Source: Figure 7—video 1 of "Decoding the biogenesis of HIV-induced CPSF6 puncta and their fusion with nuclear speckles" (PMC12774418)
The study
The authors examine how the host protein CPSF6 and components of nuclear speckles (membraneless bodies in the nucleus), including the scaffold protein SRRM2, behave in the nuclei of human cells infected with HIV-1.

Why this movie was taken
It is a live-imaging companion to a time course of fixed infected cells. HEK293 cells with endogenous SRRM2 fused to HaloTag were transduced for 24 h with CPSF6-mNeonGreen, then infected with VSV-G-pseudotyped, Env-deleted HIV-1 in the presence of nevirapine, a reversible reverse transcriptase inhibitor. Green is CPSF6, red is SRRM2 (TMR HaloTag ligand), blue is nuclei (Hoechst); the virus itself is not labelled. Spinning disk z-stacks (0.33 µm steps) were taken from about 9 h after infection, continuously for 27 min, and are shown as one 3D rendering in a box with axes in µm. The viewing angle differs between the first and last frames, so apparent movement may be partly camera movement. No clock is visible in those frames; it is unsure whether the file covers the full 27 min.

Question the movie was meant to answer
How do the CPSF6 and SRRM2 signals behave over time in infected cells, and how are they positioned relative to each other?

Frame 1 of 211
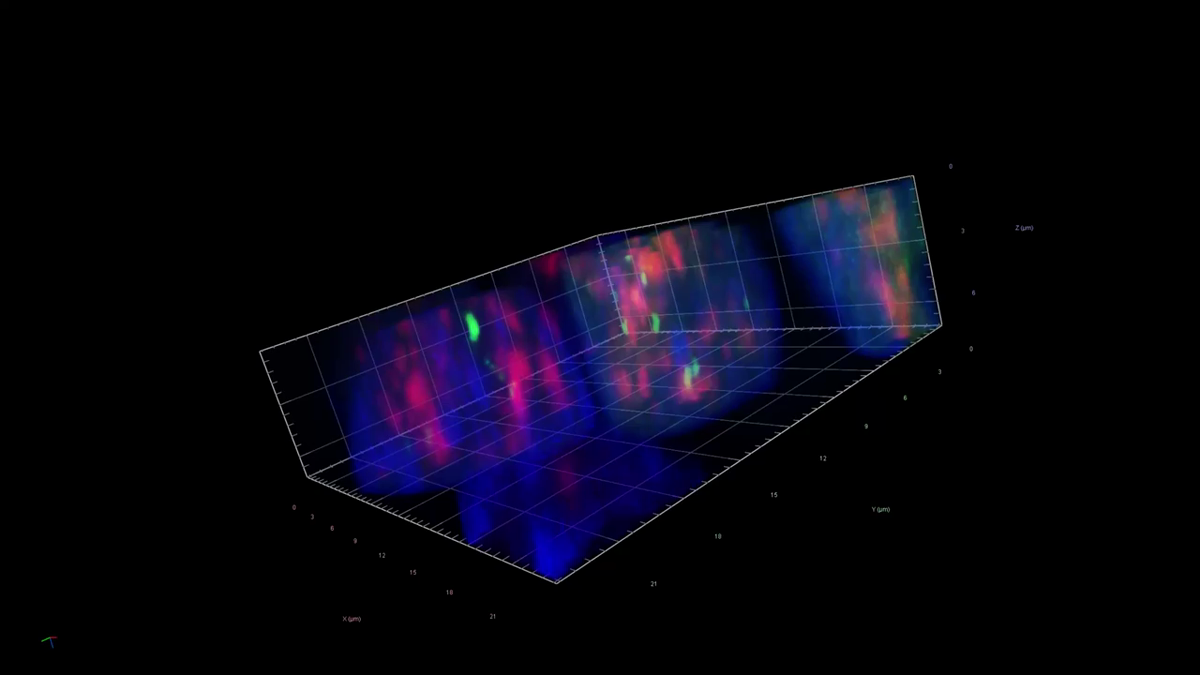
These are nuclei of human HEK293 cells about 9 h after HIV-1 exposure, and CPSF6 has already gathered into discrete bodies in at least two of them. CPSF6 normally works in pre-mRNA 3′-end processing and is mostly spread through the nucleoplasm. SRRM2 helps scaffold nuclear speckles, which store and concentrate splicing factors. In other work, incoming viral capsids bind CPSF6, which helps them pass the nuclear pore and reach speckles, where CPSF6 clusters build up. Nevirapine blocks reverse transcription, so any capsids here should be held before viral DNA is completed.

The experiment asks whether CPSF6 bodies form apart from speckles and then join them, or grow in place. Both arrangements are present now. In one nucleus a large, compact CPSF6 body sits clear of the SRRM2 domains, while fainter CPSF6 puncta lie between it and a speckle, and some CPSF6 overlaps SRRM2. The neighbouring nucleus holds several smaller bodies, some touching or overlapping SRRM2, above a diffuse CPSF6 pool. Another nucleus shows little CPSF6, probably reflecting uneven transduction.

The bodies are probably induced by capsids, but the virus is unlabelled and CPSF6 is supplied exogenously, so overexpression could contribute. The vertical stretch of speckles largely reflects poorer axial resolution.

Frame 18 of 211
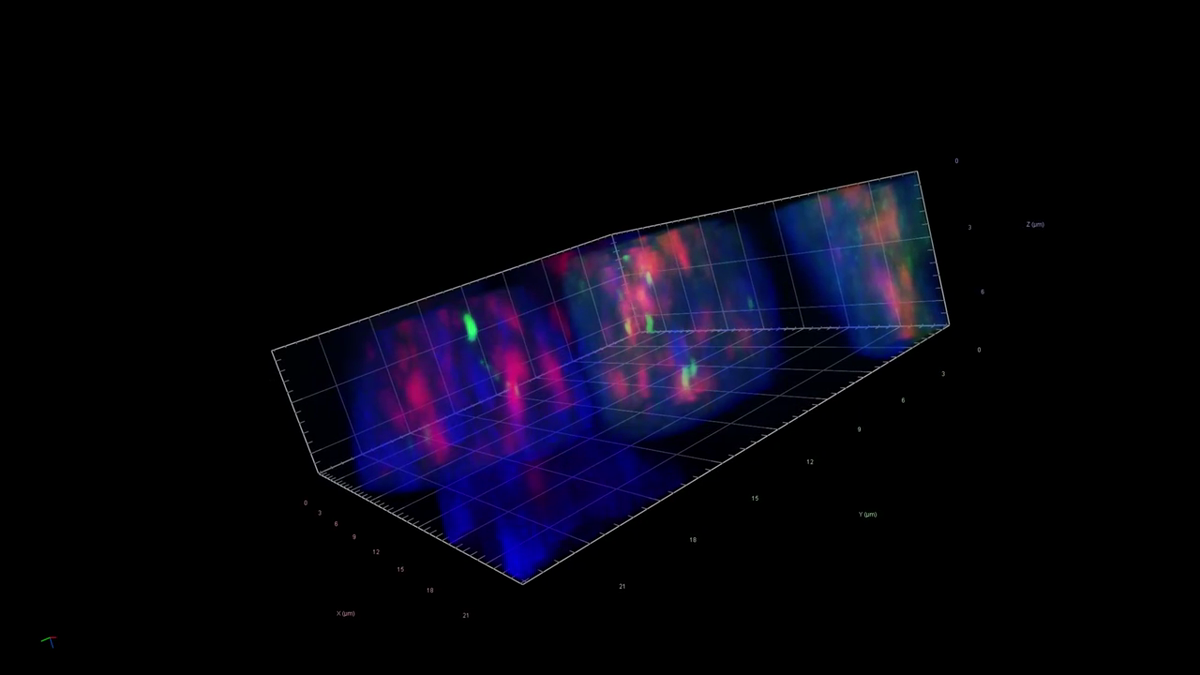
The CPSF6 bodies and SRRM2 speckles hold their arrangement: no body forms, fuses or joins a speckle, and the small shifts match the turning view. The change in angle does test their positions slightly. The large CPSF6 body stays clear of SRRM2, the faint puncta still lie between it and the nearest speckle, and the CPSF6 signal within that speckle now resolves into two small foci that both still overlap it. In the neighbouring nucleus, the paired bodies remain against their SRRM2 domain, which suggests real contact, although the turn is small.

Diffuse CPSF6 differs between these nuclei. The one with the largest body has almost no visible nucleoplasmic pool, while its neighbour has a clear pool and smaller bodies, and the partly cropped far nucleus has diffuse signal without obvious bodies. This weakens simple overexpression as the cause and would fit CPSF6 being recruited onto capsids, possibly draining the free pool, though low expression in that cell could also explain it.

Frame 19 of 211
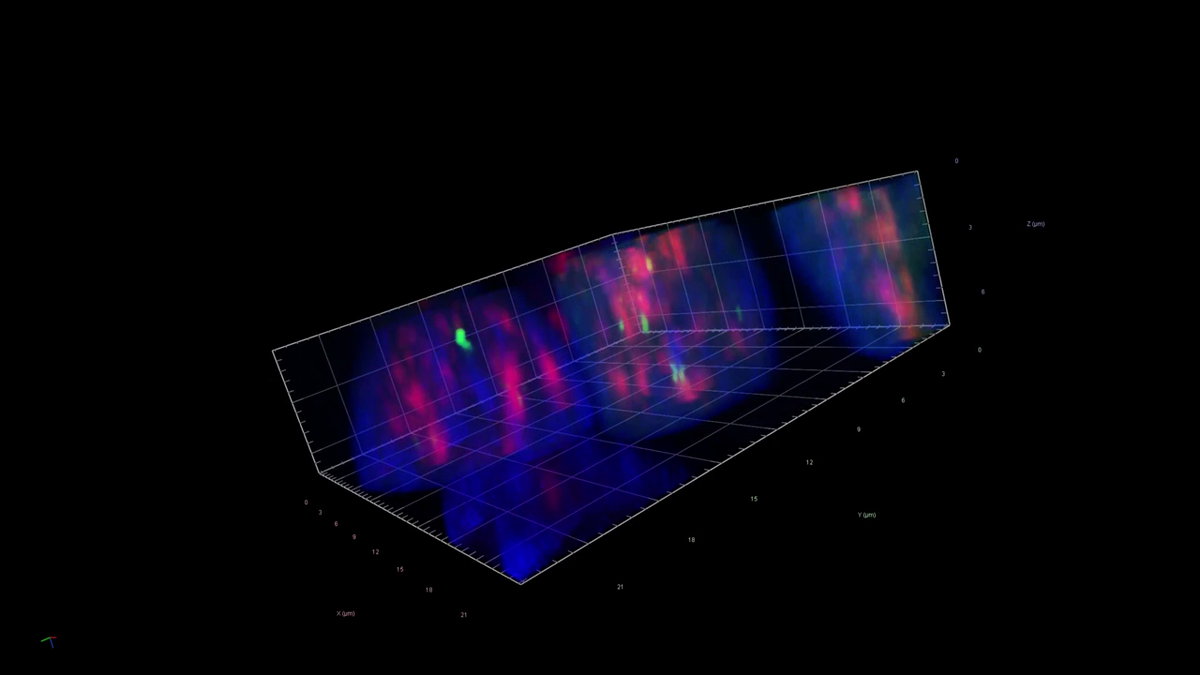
The CPSF6 bodies now show real rearrangement, because the box barely turns while the structures inside change. The large body shifts by roughly 0.7 µm, well beyond the shift of the speckle beside it, and goes from a straight rod to a compact head with a short tail, on the side where the faint puncta lay. Only a faint trace of those puncta remains, close to the speckle. They may have coalesced with the large body, but dispersal, movement or signal loss is equally possible, since no fusion is seen. The body remains clear of SRRM2.

In the neighbouring nucleus, the bodies move independently. The uppermost bright one rises along the depth axis by roughly 0.6 µm while others keep their level, and a small focus near the upper face of the volume, beside the same large speckle, is lost from view. The paired bodies overlap SRRM2 less and now sit at the speckle's edge, so their contact looks looser than I suggested earlier. Ordinary chromatin-constrained jostling would produce such moves.

Diffuse CPSF6 drops by roughly a fifth to a third in all three nuclei, so general bleaching is likelier than recruitment to bodies. The earlier stillness was probably a single time point viewed from turning angles, so it was not evidence of stability.

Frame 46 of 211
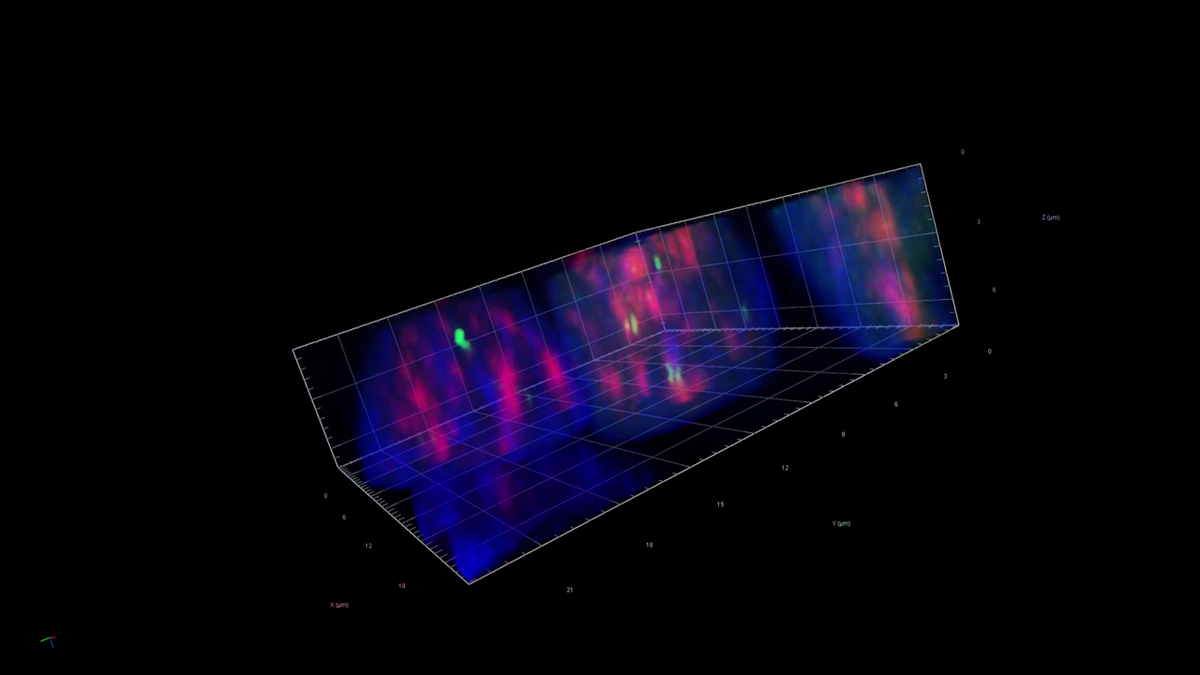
The CPSF6 bodies and speckles show no clear rearrangement: shapes persist while their alignments slide smoothly with the turning box, as expected if one time point is being viewed from new angles. The turn does test which contacts are real.

In the nucleus with the large body, the small CPSF6 focus that seemed embedded in a speckle now appears beside it, so my earlier reading of overlap there was probably a projection effect. In the neighbouring nucleus, the uppermost body separates from SRRM2 in view, while two bodies farther down come to lie over it. These opposite changes reflect depth, not movement out of or into speckles. The paired bodies stay at the edge of their SRRM2 domain, which makes close apposition more credible there.

The large body keeps its head and tail, well clear of SRRM2, and the faint puncta have not returned. CPSF6 bodies therefore probably sit at varied distances from speckles, with several beside rather than inside them.

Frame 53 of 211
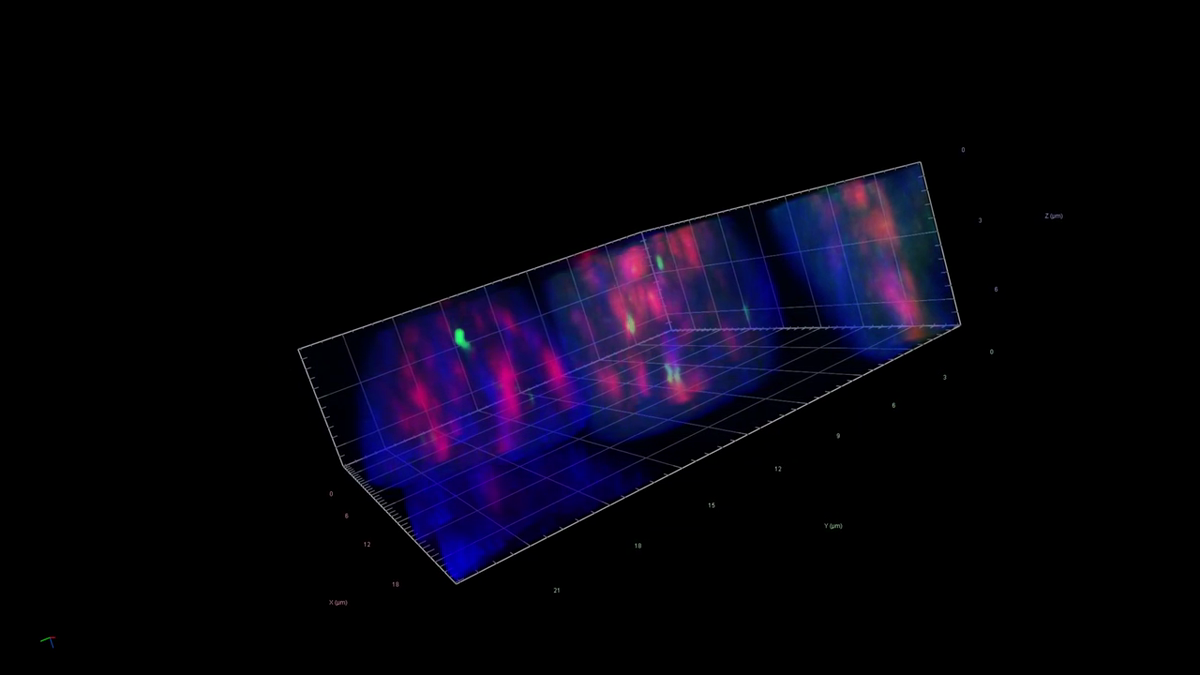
The CPSF6 bodies and speckles show no convincing rearrangement. The nuclei turn slightly with the box, and the structures keep their shapes and slide smoothly past one another, so this again looks like one time point seen from new angles and says nothing about how long the bodies last.

One change could be mistaken for fusion. In the neighbouring nucleus, the two CPSF6 bodies lying over SRRM2 gradually close up into what looks like a single body. They are probably lining up at different depths, since nothing else deforms. The lower pair stays distinct at the edge of its SRRM2 domain, which again favours real apposition.

In the nucleus with the large body, the small CPSF6 focus moves slightly farther from the speckle in view, supporting the correction that it lies beside SRRM2, not within it. The large body remains apart from SRRM2, so close speckle contact does not seem necessary to maintain a CPSF6 body at this moment.

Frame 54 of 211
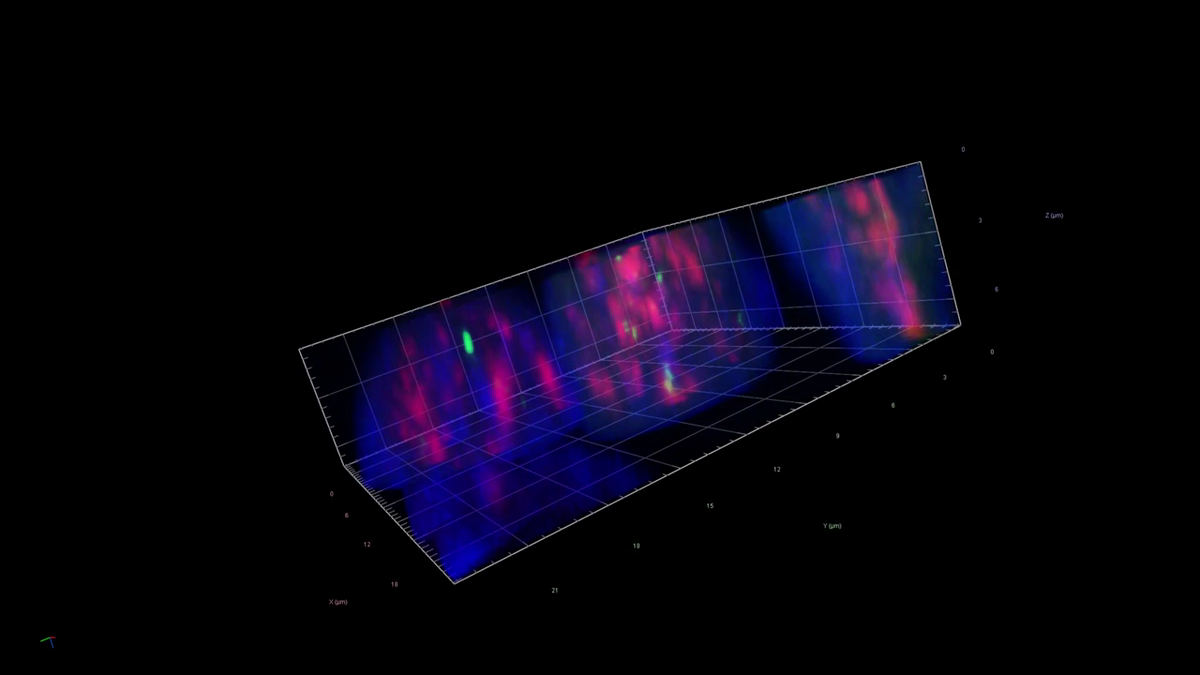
The CPSF6 bodies rearrange again, this time with the box almost still, so this is probably a new time point. The large body shifts by a fraction of a micrometre and becomes a straight rod without its tail. That reversal suggests the head-and-tail shape I described earlier came from the body jostling while the z-stack was acquired, so it is poor evidence that the body absorbed the faint puncta. It still sits clear of SRRM2.

In the neighbouring nucleus, the apparent single body over SRRM2 resolves into two small ones, supporting alignment rather than fusion. The uppermost body drops back by roughly the distance it rose at the previous sampling, as expected of a body jostling in a confined space. The pair at the speckle's edge now stacks nearly end to end, and its lower part overlaps SRRM2: the bodies shift locally yet keep their association, perhaps through loose tethering. A small CPSF6 focus is visible again at the rim of the large speckle, near the upper face of the volume. It is probably the focus seen beside this speckle at the start, which had slipped beyond that face or dimmed, so it need not be a new assembly.

Diffuse CPSF6 falls by about a quarter once more, a repeated step that fits bleaching with each stack.

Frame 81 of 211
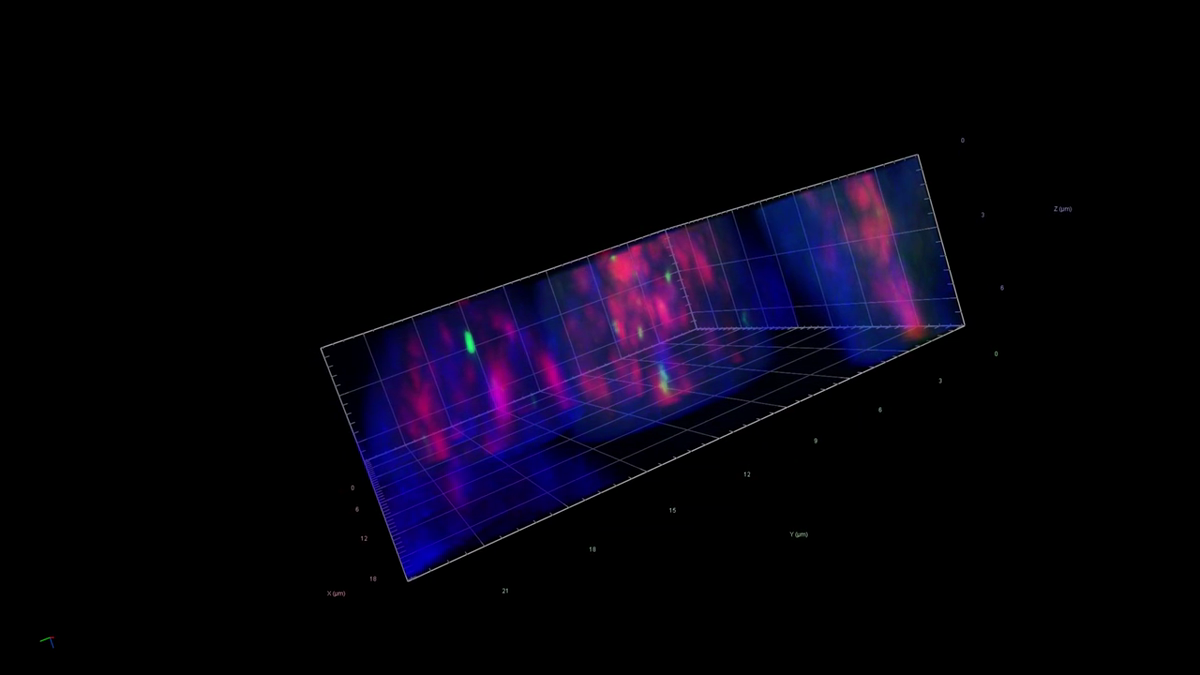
The CPSF6 bodies and SRRM2 speckles show no clear rearrangement. Their shapes persist while their alignments slide steadily with the turning box, so this is probably still the single time point that began at the last jump, and it tells us nothing new about dynamics.

The turn does sort out depth. In the neighbouring nucleus, the two small bodies over SRRM2 draw well apart sideways without changing shape, strengthening the view that they are separate assemblies that only lined up earlier. The end-to-end pair keeps its overlap with its SRRM2 domain, so that contact is probably real. The focus at the upper edge of the large speckle also stays there.

In the nucleus with the large body, the small focus now appears between two speckles, weakening its link to either, and the large body remains clear of SRRM2. CPSF6 bodies within the same cells therefore seem to differ in speckle association, perhaps reflecting different stages or sites of assembly.

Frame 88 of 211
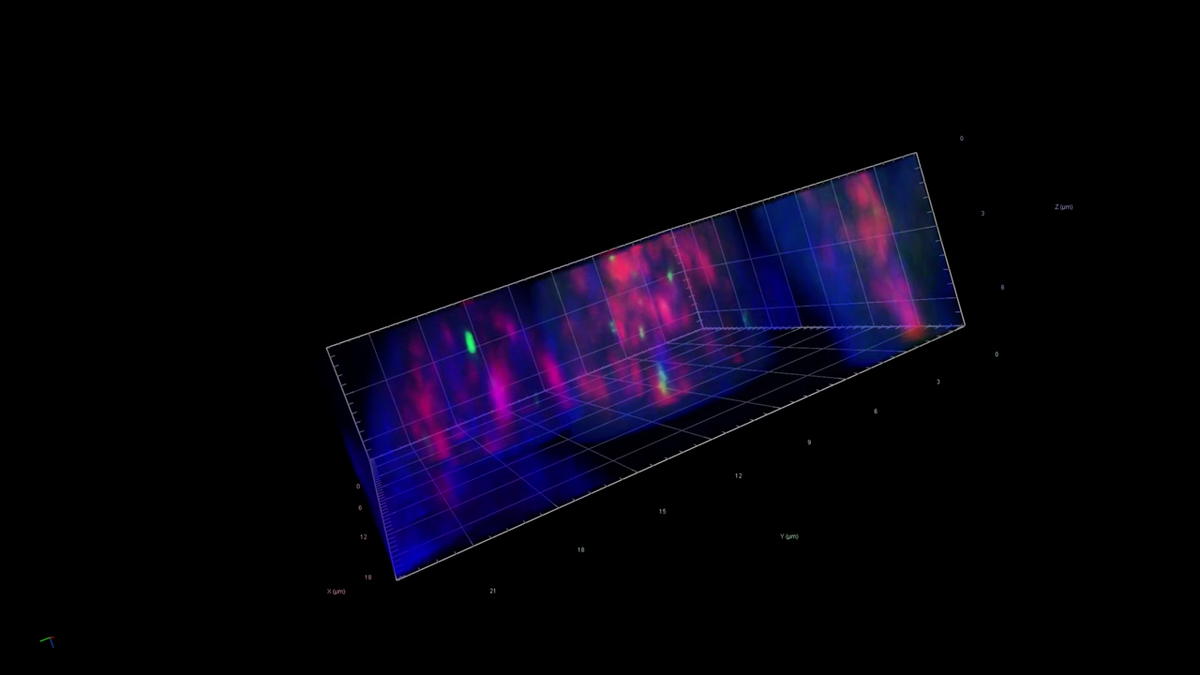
The CPSF6 bodies and SRRM2 speckles did not visibly reorganise. The view turns only a few degrees and every structure keeps its shape and brightness, so this is probably still the same time point and cannot show whether the bodies are stable or mobile.

The small turn supports the earlier depth readings. In the neighbouring nucleus, the two small bodies over SRRM2 drift slightly farther apart in view, and one now lies nearer the margin of the speckle cluster, so its apparent overlap may be partly projection. The end-to-end pair keeps its overlap with SRRM2, which remains the best candidate for real contact. In the nucleus with the large body, the small focus still falls between two speckles, and the large body stays a compact rod clear of SRRM2.

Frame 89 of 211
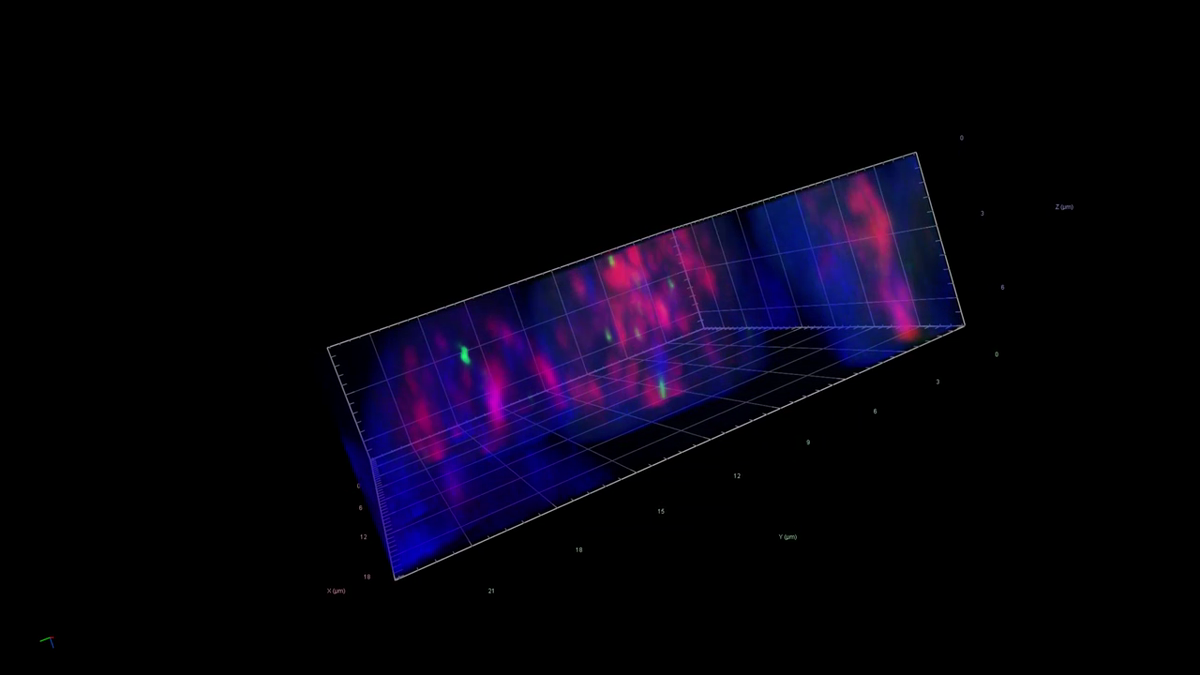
The CPSF6 bodies and speckles have moved on to another time point, and only part of their displacement is shared. In both nuclei, the SRRM2 domains shift along the depth axis by about 0.2 µm, which suggests slight stage or whole-cell drift. The large body moves the same way by roughly 0.7 µm, so it advances about half a micrometre past the speckle beside it, and it changes from a smooth rod to a kinked, lobed shape, still clear of SRRM2. Repeated reshaping fits jostling during acquisition, though internal flexibility is possible.

A chain of very faint CPSF6 puncta is visible again in the gap between the large body and that speckle. Such puncta therefore persist or re-form there, which weakens the idea that the large body had absorbed them.

In the neighbouring nucleus, the focus at the rim of the large speckle brightens while the diffuse pool fades by about a quarter, most simply because it now sits more fully inside the imaged volume. The end-to-end pair shortens to one slender body and loses over a third of its signal, through fusion, alignment or loss of the dimmer partner, yet keeps its SRRM2 domain. That association has now persisted across several time points, supporting stable apposition.

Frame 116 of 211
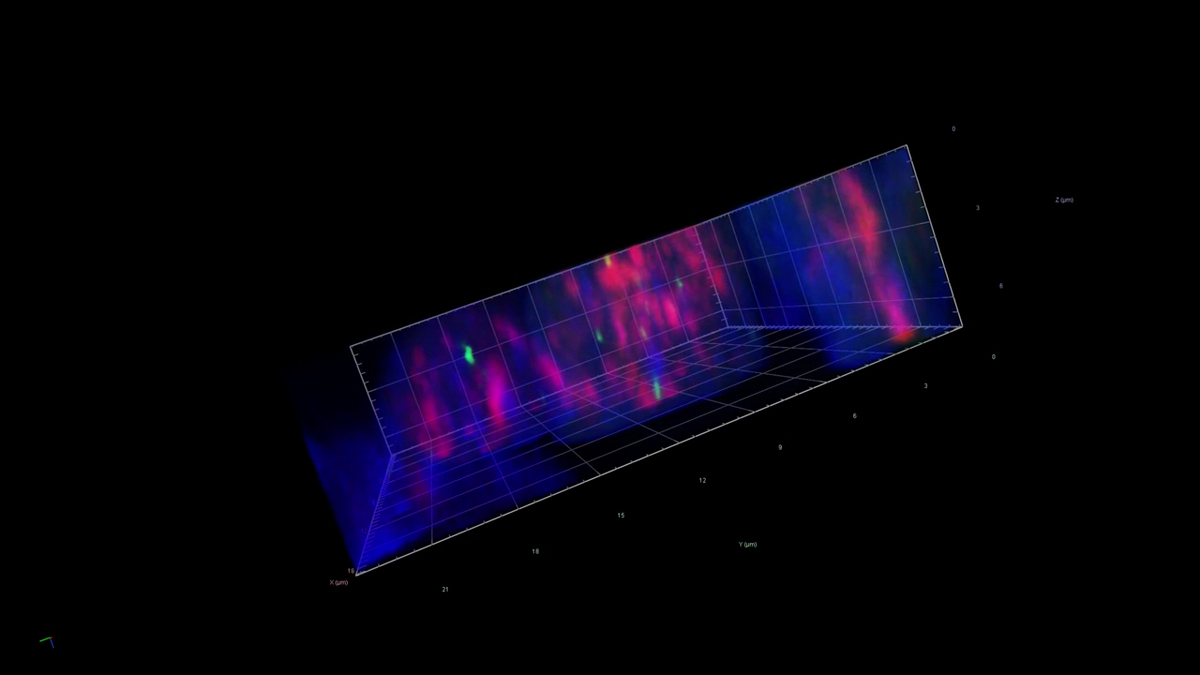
The CPSF6 bodies and SRRM2 speckles did not visibly reorganise: each keeps its shape while their alignments slide with the turning box, so this is probably still the time point that began at the last jump. That leaves body lifetime and mobility untested here.

The turn does separate real neighbours from chance alignments. In the neighbouring nucleus, the two small bodies draw farther apart, and one now lies in a gap beside the SRRM2 cluster, so my earlier placement of it over SRRM2 was probably projection. The other still overlaps SRRM2. The focus at the rim of the large speckle now mixes its signal with SRRM2, but its gradual shift fits the changing line of sight, not entry into the speckle.

The slender body keeps its SRRM2 domain, still the most credible contact, while the large kinked body stays clear. CPSF6 bodies therefore still appear mixed in their speckle association, even within one nucleus.

